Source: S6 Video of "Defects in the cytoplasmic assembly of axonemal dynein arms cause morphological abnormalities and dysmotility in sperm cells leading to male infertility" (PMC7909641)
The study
The authors examine men diagnosed with primary ciliary dyskinesia who carry mutations in genes for factors that help assemble axonemal dynein arms (the motor complexes of cilia and flagella) in the cytoplasm. They compare respiratory cilia and sperm flagella from the same men by high-speed video microscopy, immunofluorescence and electron microscopy.

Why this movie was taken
It is part of the high-speed video analysis of respiratory cilia, in a series that also includes a healthy control and other affected men. It shows ciliated respiratory cells, taken by nasal brush biopsy, from individual OP-516, who carries two different variants in LRRC6 (c.630delG and c.436G>C). Single panel, greyscale transmitted light; no fluorescent marker is described. According to the methods, cilia were filmed at 25°C with a 40x or 63x objective; which one was used here is not stated. There are 66 frames; the frame interval, playback speed and scale are not given, and no clock or scale bar is visible in the frames supplied.

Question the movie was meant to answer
Do the cilia of these cells move, and if so, how?

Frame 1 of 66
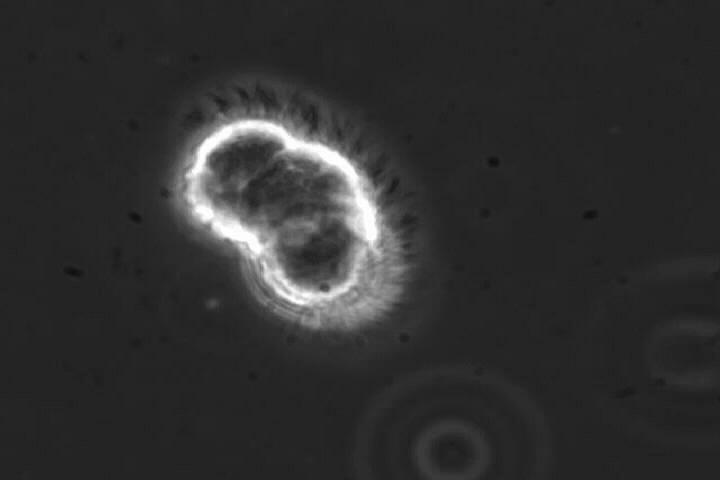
A small clump of nasal epithelial cells, freed by the brush and rounded up, still carries its motile cilia. These stand off the upper and outer edge as separate short tufts and form a dense fringe around one end. The opposite flank shows few or none, so it may be a non-ciliated side of the clump; the fine curved lines hugging part of it could be flattened cilia, but membrane edges or phase fringes are at least as likely. These cells have therefore built and docked many ciliary axonemes, despite carrying two LRRC6 variants.

Each motile cilium normally contains nine outer microtubule doublets around a central pair. Outer and inner dynein arms use ATP to slide neighbouring doublets, and the axoneme converts that sliding into bending; in healthy airway, cilia beat several times per second in coordinated waves that move mucus. Dynein arms are preassembled in the cytoplasm before transport into the cilium, and LRRC6 is known from other work to assist this, together with ZMYND10 (PMC5895051). The single-base deletion should shift the reading frame. The substitution changes aspartate 146 to histidine, and in other patients who carry it on both gene copies, examined nasal cilia did not move and had almost no outer or inner arms (PMC3602302), so it probably leaves little function.

The movie tests whether enough motor reaches these axonemes to drive beating. A single frame captures posture only: upright or leaning cilia could be paused, stiff or mid-stroke.

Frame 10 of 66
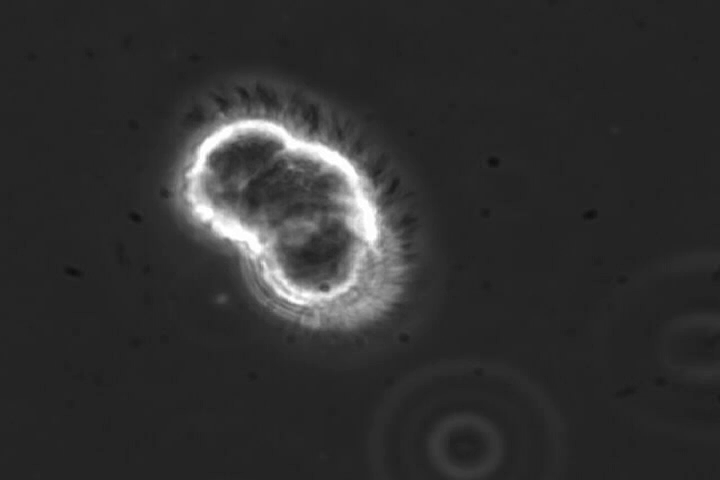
The cilia hold still: each tuft along the upper and outer edge keeps the same position, angle and curvature through these ten frames, and so does the dense fringe at the end. Beating cilia would be caught at differing phases, even with an unknown frame interval, because sampling could hide a beat only if every tuft returned to the same posture each time. The postures in the first frame therefore look like resting shapes rather than moments in a stroke.

The surrounding fluid does move. Loose out-of-focus particles drift slowly the same way, with no swirling or jet near the cilia; the one close beside the clump covers only about 60% of the distance of one farther away. Drag near the cells or glass, or a different depth, probably explains the difference. This is probably bulk flow in the chamber carrying them passively, while the clump stays put, perhaps stuck to the glass.

Stillness fits axonemes with too few working dynein arms to slide their doublets, as expected if LRRC6-dependent preassembly fails. Loss of ATP in damaged cells could look the same, and the interval may be too short to exclude slow or intermittent beating.

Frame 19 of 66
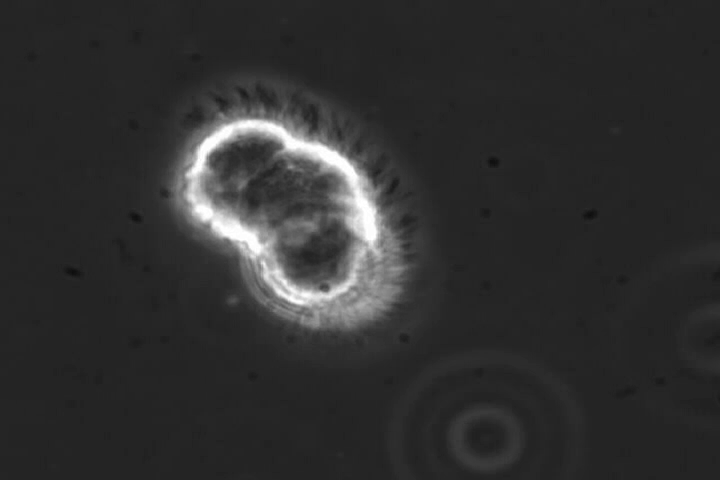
The cilia remain immotile. Through nine more frames, the tufts along the upper and outer edge and the dense fringe at the end keep the same angles and curvature, with no bend travelling along a shaft and no twitching at the tips. The intermediate frames also match, which makes it less likely that sparse sampling is hiding a beat. Cells with normal cilia would also tend to rock or rotate a small clump, yet this one stays fixed, though adhesion to the glass could hold it.

Fluid still carries the out-of-focus particles steadily one way, without pulses or reversals. The particle beside the sparsely ciliated flank again travels only a little over half as far as a more distant one. The lag persists without any surge or reversal, so it still looks like slower flow near the cells or glass, or at another depth, rather than ciliary pumping.

Missing dynein arms remain a plausible cause, but stillness alone cannot distinguish absent motors from motors without ATP.

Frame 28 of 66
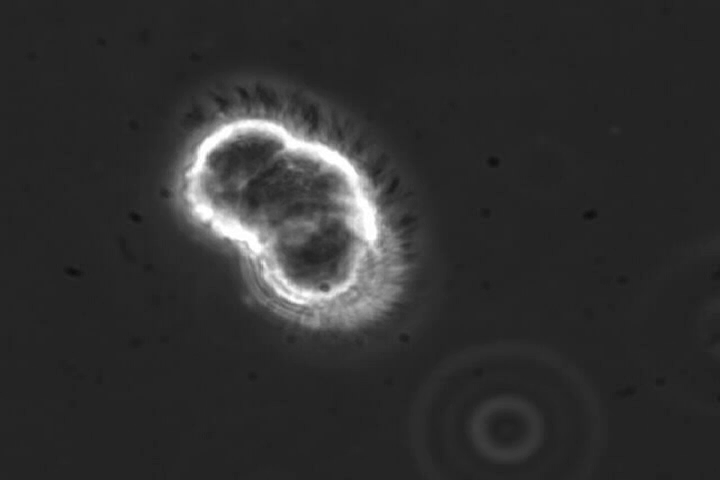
The cilia are still not beating. The tufts on the upper and outer edge and the dense fringe at the end hold the same posture throughout this interval, with no isolated twitch or stiff flicker at the tips. Residual dynein activity can produce such feeble movement in some other forms of ciliary dyskinesia, so any function left by the LRRC6 substitution is not enough to bend these axonemes visibly here, if the cells still have ATP.

The out-of-focus particles keep drifting steadily in the same direction. The one near the sparsely ciliated flank now reaches the edge of the clump, without being visibly pushed away or swept along the surface. That fits passive transport, although this side has few cilia to test. The clump is not carried along with the fluid, so it is probably attached to the glass, and its stillness says little about ciliary force. The cilia are not visibly deflected either, but because the particles are out of focus, the flow at the ciliary tips is unknown and this says little about axonemal stiffness.

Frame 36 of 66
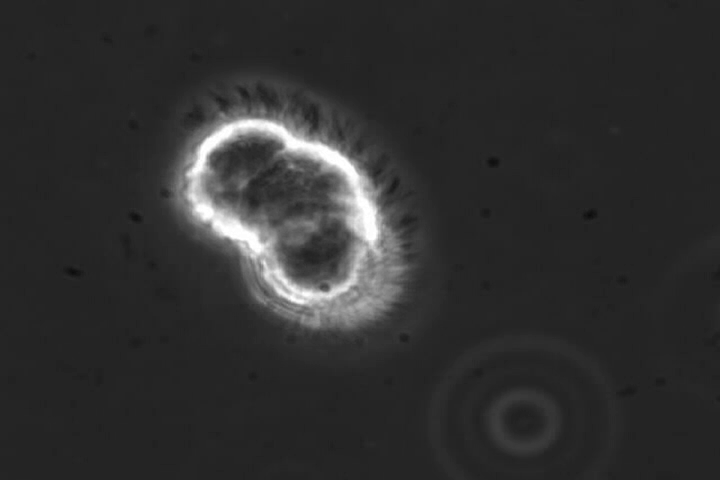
The cilia remain immotile, with no visible beat or twitch. In the dense fringe at the end of the clump, the shafts keep the same splayed arrangement from frame to frame, and the tufts along the upper and outer edge are equally still. In other forms of ciliary dyskinesia, losing outer dynein arms alone can leave a weak or slow beat, whereas losing inner arms as well usually abolishes it. Uniform stillness would therefore fit a shortage of both arm types, as expected when cytoplasmic preassembly fails, but it is not proof: cilia lacking mainly outer arms can also be fully immotile (PMC13256310). The movie cannot show the arms or exclude ATP loss.

The small particle that had reached the sparsely ciliated flank slides on across the flank's edge and fades into the cells' halo, still in the same direction, so it probably passes above or below them rather than meeting cilia. Another out-of-focus particle beyond the fringe keeps drifting smoothly away from the clump, without oscillating or changing course. It too probably lies at another depth, so it is only a weak test of ciliary pumping. In the airway, cilia this still could not propel mucus, leaving clearance largely to coughing and airflow.

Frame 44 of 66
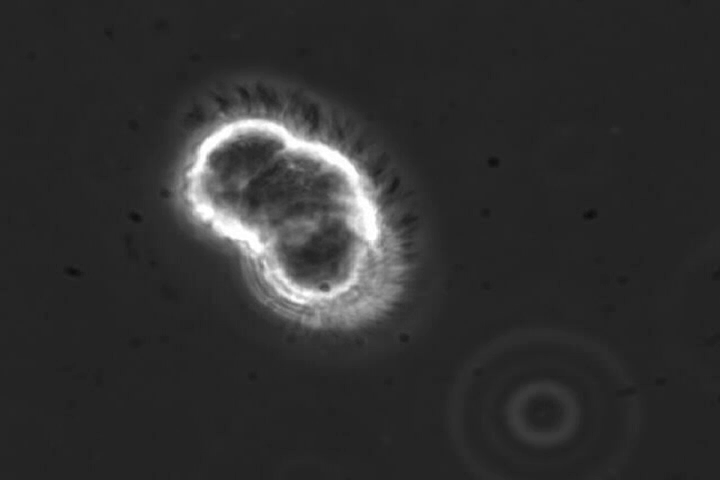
The cilia are still immotile. Through these frames the upper and outer tufts and the dense end fringe keep their individual angles, and no shaft straightens or recoils. This adds to the evidence against slow or intermittent beating within the recording, and again fits axonemes that have too little working dynein to slide their doublets. It does not settle the cause: axonemes without dynein arms and axonemes with arms but no ATP could both look like this. Supplying ATP to permeabilised cells, or staining for the arms, could separate the two.

The out-of-focus particle beyond the fringe keeps drifting smoothly away from the clump, without oscillating, so there is no sign of a beating cilium stirring it. Because it probably lies at another depth, it does not report the flow at the ciliary tips.

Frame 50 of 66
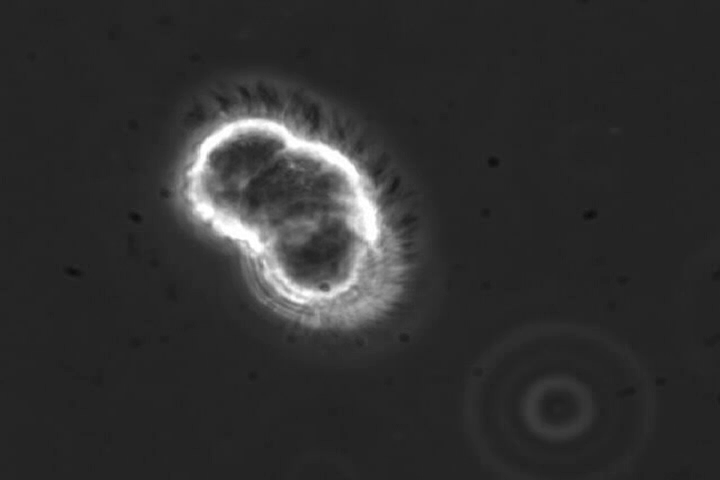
The cilia are still immotile. The upper and outer tufts and the dense end fringe hold the same angles and curvature through all these frames, with no stroke, twitch or recoil.

The stillness extends over the whole ciliated surface, which probably belongs to more than one cell. A defect in dynein preassembly would affect every ciliated cell this way, because all carry the same LRRC6 variants, whereas patchy damage from brushing might leave some tufts beating. Damage shared by the whole clump would still look the same. The cell bodies do not visibly swell, bleb or change outline, so there is no sign of cells breaking down during the recording, but this does not show that they still have ATP.

The out-of-focus particle beyond the fringe continues its smooth drift away from the clump, in small, similar steps, adding no evidence of ciliary stirring.

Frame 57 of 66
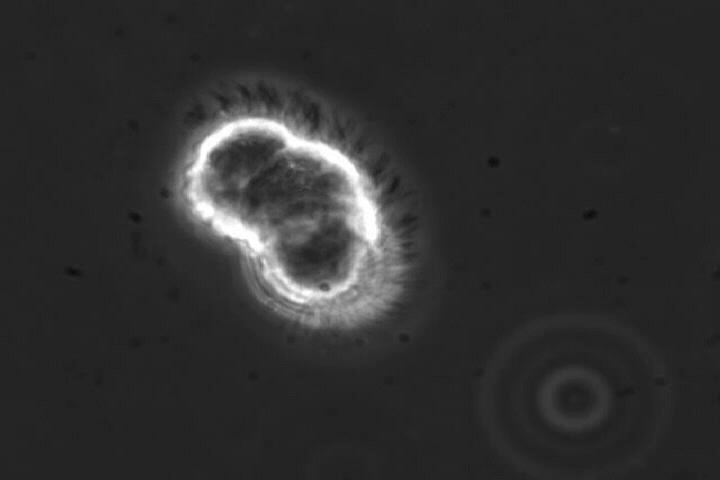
The cilia are still immotile: the upper and outer tufts and the dense end fringe keep the same angles and curvature in every frame relative to the cells that bear them. The clump does not rock; it only creeps, by far less than 1% of its length, and its cilia ride along rigidly, so this is slow slippage or drift and not ciliary work. The fixed leaning and bending of the tufts may be passive, set by crowding or contact with the cell surface or glass, although cilia that have run out of ATP could also look bent. In work on other cilia and flagella, dynein without ATP binds tightly to the neighbouring doublet, even where the axoneme has been passively bent (PMC6249098), and this should stiffen the axoneme, whereas axonemes without arms lack those cross-links and should bend more easily. Nothing visibly pushes on these cilia, so the movie cannot tell the two states apart.

The out-of-focus particle beyond the fringe continues its slow, even drift in the same direction, as passive transport by bulk flow would predict, with no sign of ciliary pumping. The sharp dark specks that never move are probably dirt in the optical path, so they say nothing about flow near the cells.

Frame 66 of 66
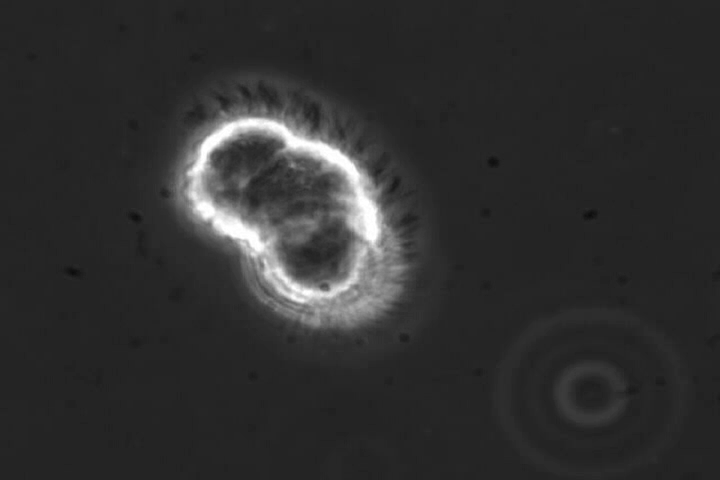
The cilia stay immotile to the end of the movie: the upper and outer tufts and the dense end fringe finish in the same posture relative to the cells, with no stroke or twitch. Over the whole recording the clump has crept smoothly by about 1% of its length or less and turned by about half a degree, carrying its cilia rigidly. The out-of-focus particle has meanwhile glided about half a clump length in small, even steps, so time is passing and the fluid moves while the axonemes do not bend.

For this clump, then, the answer is that the cilia are present but show no visible movement. The simplest account is that the two LRRC6 variants together leave too little assembled dynein to slide the doublets, although the cilia themselves still formed. That remains an inference, because the movie shows neither the dynein arms nor whether the cells have ATP. With the frame interval unknown, it also cannot exclude rare beating over longer times, and one clump may not represent the whole airway. It does not test this man's sperm: flagella use partly different dynein heavy chains, but reports of LRRC6 disease describe loss of dynein arms in both cilia and sperm (PMC7256033), so a flagellar defect would be expected.

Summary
Motile cilia bend when axonemal dynein arms use ATP to slide neighbouring microtubule doublets. Those arms are preassembled in the cytoplasm, and LRRC6 is known from other work to assist this. In frame 1, a small clump of nasal epithelial cells from OP-516 carries separate ciliary tufts along its upper and outer edge and a dense fringe at one end, so the cells could build and dock axonemes. From frame 1 to frame 66 these cilia held the same angles and curvature relative to their cells, with no stroke, twitch or recoil. The clump did not rock; it only crept by about 1% of its length or less and turned about half a degree, carrying the cilia rigidly. Fluid meanwhile carried out-of-focus particles steadily one way, at different speeds; one reached the sparsely ciliated flank by about frame 28 and faded across its edge, and another drifted smoothly past the fringe until the end. This was probably bulk flow rather than ciliary pumping. The stillness fits too little working dynein: patients with the c.436G>C change on both gene copies had immotile nasal cilia almost without arms (PMC3602302). ATP loss could look the same. Frame numbers are the only clock, so durations are unknown.

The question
The cilia of these cells do not visibly move: they are present but immotile. The movie answers this clearly for this clump and recording. Frames 1, 19, 36, 50 and 66 show the tufts and fringe in matching postures, and the frames between them agree, so a beat hidden by sampling is unlikely. The drifting particle in the same frames shows that time is passing. In the healthy control of the same series, cilia change posture from frame to frame, repeat roughly every nine frames and swing their clump; if the frame interval is the same, this recording spans about seven such beats. With the interval not stated, rare beating over longer periods and movement too small to resolve remain possible. Why the cilia are still is not answered: dynein arms and ATP are not visible, and other clumps were not seen here.

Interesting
1. Ciliary tufts along the upper and outer edge hold fixed leaning or bent postures. Crowding or contact could bend arm-less axonemes passively, or dynein without ATP could lock them. I am confident of the static posture, not its cause. Bending cilia with a flow pulse or micropipette would measure stiffness, and adding ATP to permeabilised cells would test for working dynein.

2. Cilia on the upper and outer edge group into separate tufts. Tips may adhere through mucus when no beating separates them, or each tuft may sit on one cell. Confidence is low. Washing with a mucolytic, or staining cell borders and cilia together, would distinguish these.

3. The lower flank, which looked sparsely ciliated, carries fine parallel curved lines hugging the cell. They could be flattened cilia, but similar concentric lines surround cells away from the beating cilia in the healthy control, so membrane edges or phase-contrast fringes are more likely. Confidence is low. Focusing through the clump and staining acetylated tubulin would show whether this surface is ciliated.

